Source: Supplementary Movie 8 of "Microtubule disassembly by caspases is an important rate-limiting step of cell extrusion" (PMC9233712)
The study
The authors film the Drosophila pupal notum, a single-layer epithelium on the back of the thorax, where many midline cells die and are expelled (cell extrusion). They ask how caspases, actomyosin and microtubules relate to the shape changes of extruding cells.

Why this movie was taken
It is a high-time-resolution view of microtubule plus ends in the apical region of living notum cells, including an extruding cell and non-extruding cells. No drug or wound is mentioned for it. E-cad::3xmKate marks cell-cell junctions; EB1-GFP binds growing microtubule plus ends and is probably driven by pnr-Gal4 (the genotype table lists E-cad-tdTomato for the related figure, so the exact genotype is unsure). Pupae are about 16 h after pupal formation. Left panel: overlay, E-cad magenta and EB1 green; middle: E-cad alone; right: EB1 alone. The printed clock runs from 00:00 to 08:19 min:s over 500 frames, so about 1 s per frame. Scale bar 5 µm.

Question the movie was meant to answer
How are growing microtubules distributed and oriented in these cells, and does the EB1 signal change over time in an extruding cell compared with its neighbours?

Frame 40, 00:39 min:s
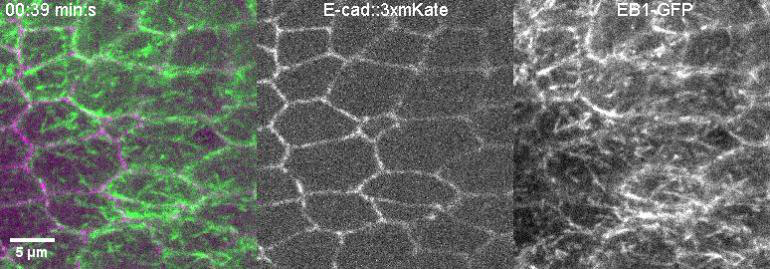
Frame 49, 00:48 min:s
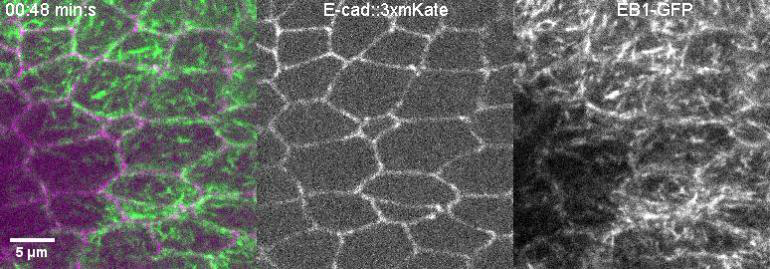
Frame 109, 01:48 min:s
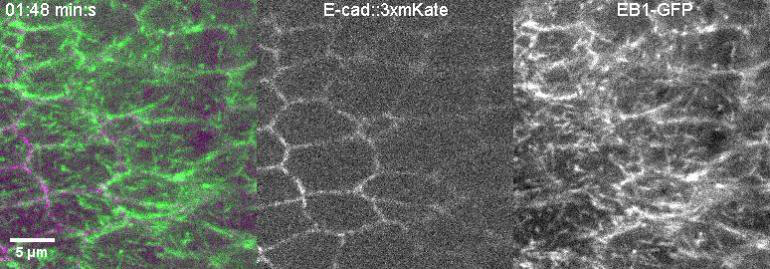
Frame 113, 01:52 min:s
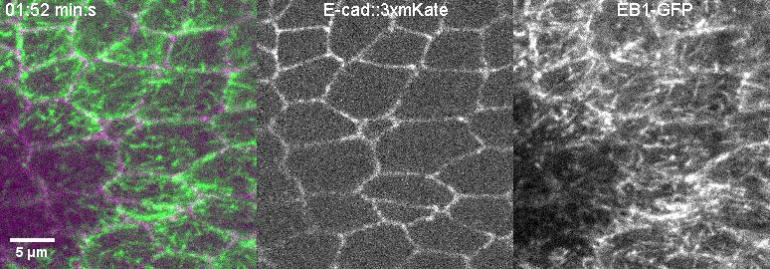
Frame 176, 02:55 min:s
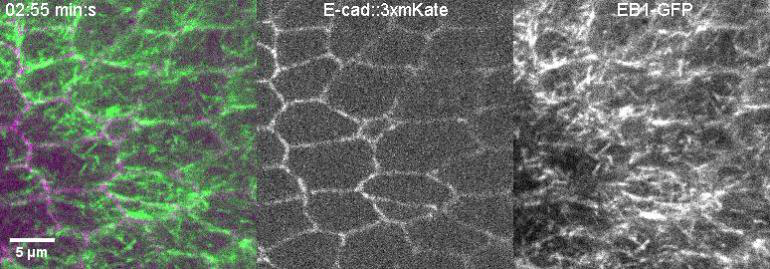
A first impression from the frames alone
The same vertex repeatedly gathers EB1 tracks, including in the most apical planes. Seen in frames: tracks curve into or meet at this vertex at 00:39, 02:08, 03:18 (several crossing streaks), 04:35-04:59 (compact bright knot), 07:07 and 07:36. A V of two streaks opens just beside it at 01:52-01:54. Note 12 reported one apical spot at a vertex here; the recurrence over minutes was not described. Established: in this tissue Mud is enriched at tricellular junctions and can pull on microtubules to orient division. Inference: some vertices may capture plus ends, or seed microtubules, already in these interphase cells. The V hints at outgrowth, but two seconds cannot give polarity.

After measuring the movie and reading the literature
Bright microtubule corner shows no vertex excess
Growing microtubule ends do run repeatedly through the cell corner the first reader picked, but the brightest part is a short border between two corners, and neither corner carries more signal than the borders that meet there would give.

The claim needs single-comet tracking and a Mud or dynein perturbation. Neither could be done here, so cause is untested.

Microtubule plus ends in this epithelium run across the cell apex and along its borders. The first reader saw EB1 streaks meeting repeatedly at one vertex and suggested capture or seeding.

The streaks are there at most listed times. The corner, however, is two tricellular vertices joined by a 2 µm border. The bright part is that border: its midpoint is at the 90th percentile of border points, the two vertices at the 37th and 25th. It ranks sixth of 51 borders, so it is not unique.

The reader's own refutation test was applied. 0 of 41 vertices average more EB1 than the sum of their borders, and 1 of 41 exceeds its brightest border, barely. Across five disc sizes or measures, vertices are dimmer than borders or equal, never brighter. E-cadherin, measured the same way, is clearly higher at vertices; a weak EB1 enrichment could still be missed. Three of three other movies show no vertex excess, one of them EB1.

Some results go the other way. 16 of 41 vertices, including 18, are brighter than their own borders in raw intensity; vertex 16 is above the border median at 6 of 8 cited frames when a larger disc takes in the bright border. Vertex 36, elsewhere, is bright.

Flow at vertices is inward at 39 of 41, which argues against seeding; simulated outward comets reverse the sign. It does not single out this corner: vertices 16 and 18 rank 11th and 20th. Simulated comets that slide along borders without vertex attraction also flow inward at 40-41 of 41 vertices. But no rule matches flow and brightness together, and the simulation does not predict which vertices have most inflow. Stopping at vertices thus stays possible, not shown.

Timing is weak: the movie is concatenated, single plane, with manual z, and intensity jumps agree. The V at 01:52 follows blurred frames.

The source reports no obvious radial orientation and measures nothing at vertices in the passages and figures seen. The nearest paper shows angle-dependent zipping of EB1 comets along borders in embryonic epidermis; Mud at notum tricellular junctions is reported for mitosis.

Conclusion: streaks real, vertex excess not found, capture unsupported. Border-following growth is the likeliest cause (about 75%), by inference.

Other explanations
1. Capture or stopping of plus ends at vertices (Mud/dynein), about 12%. For: inward flow at 39 of 41 vertices, a loose fit of the no-capture model, vertex 18 above its own borders in 18 of 25 windows. Against: 0 of 41 above the sum of borders, no excess in 3 of 3 other movies, 16 and 18 unremarkable in inflow (11th and 20th). Stopping without accumulation is not excluded.

2. Microtubule seeding at the vertex, about 3%. Against: flow at 16 and 18 is inward (-0.084, -0.057), and simulated outward comets would reverse the sign (shown at vertex 17 only). The V at 01:52 follows blurred frames 109-111 and cannot be read as outgrowth.

3. Chance crossings picked from still frames, about 10% as the main cause and probably contributing. For: vertices 16 and 18 exceed the 90th border percentile at 0-1 of 8 cited frames in all five measures of a check. Frame 428's bright cluster is inside the cell below, not at the vertex. Against: the 16-18 border is bright as a time average.

4. E-cad bleed-through, unlikely in movie 8: E-cad is high and EB1 is not at vertices; cytoplasmic pixel correlation 0.03. It is 0.19-0.30 in the other three movies, where it cannot be dismissed, but would raise vertices, not lower them.

5. Focus and splicing: real for timing. Intensity jumps, concatenated movies and manual z.

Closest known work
Nearest: PMC5093320 (opened). Same: EB1-GFP with E-cad in Drosophila epithelium; comets meeting borders at shallow angles zip along them, steep ones undergo catastrophe; a geometric model reproduces the array. Differs: embryonic epidermis for the collisions, not notum; no vertex measurement in the parts read. Left as new here: only the vertex-versus-border EB1 comparison and the inward flow bias, in one spliced notum movie.

PMC6381790 (opened at Mud/NuMA passages): citing Bosveld et al. 2016 (not found in the open search), says Mud sits at tricellular junctions in the pupal notum and recruits force generators for astral microtubules in rounding mitotic cells. Same tissue and site; differs in concerning mitosis, not interphase EB1.

PMC9233712, the source (opened by keyword).

PMC6894751 (not opened, abstract opening only): Sidekick resident at tricellular adherens junctions.

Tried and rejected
First segmentation of movies 9-11 drew false borders and gave an apparent vertex excess in movies 10 (1.25 vs 1.09) and 11 (1.08 vs 1.03). With an E-cad skeleton, used after inspecting the overlay, it vanished.

'Vertices are dimmer than borders' was rejected as a general claim: it holds for small discs (radius 2-4 px) and not for larger ones. What holds at every size is the absence of a vertex excess.

Merging of two close vertices as the cause of brightness: short borders are not brighter as a class (length vs EB1 +0.36). Kymographs showed tracks in both directions and no clear vertex-bound line.

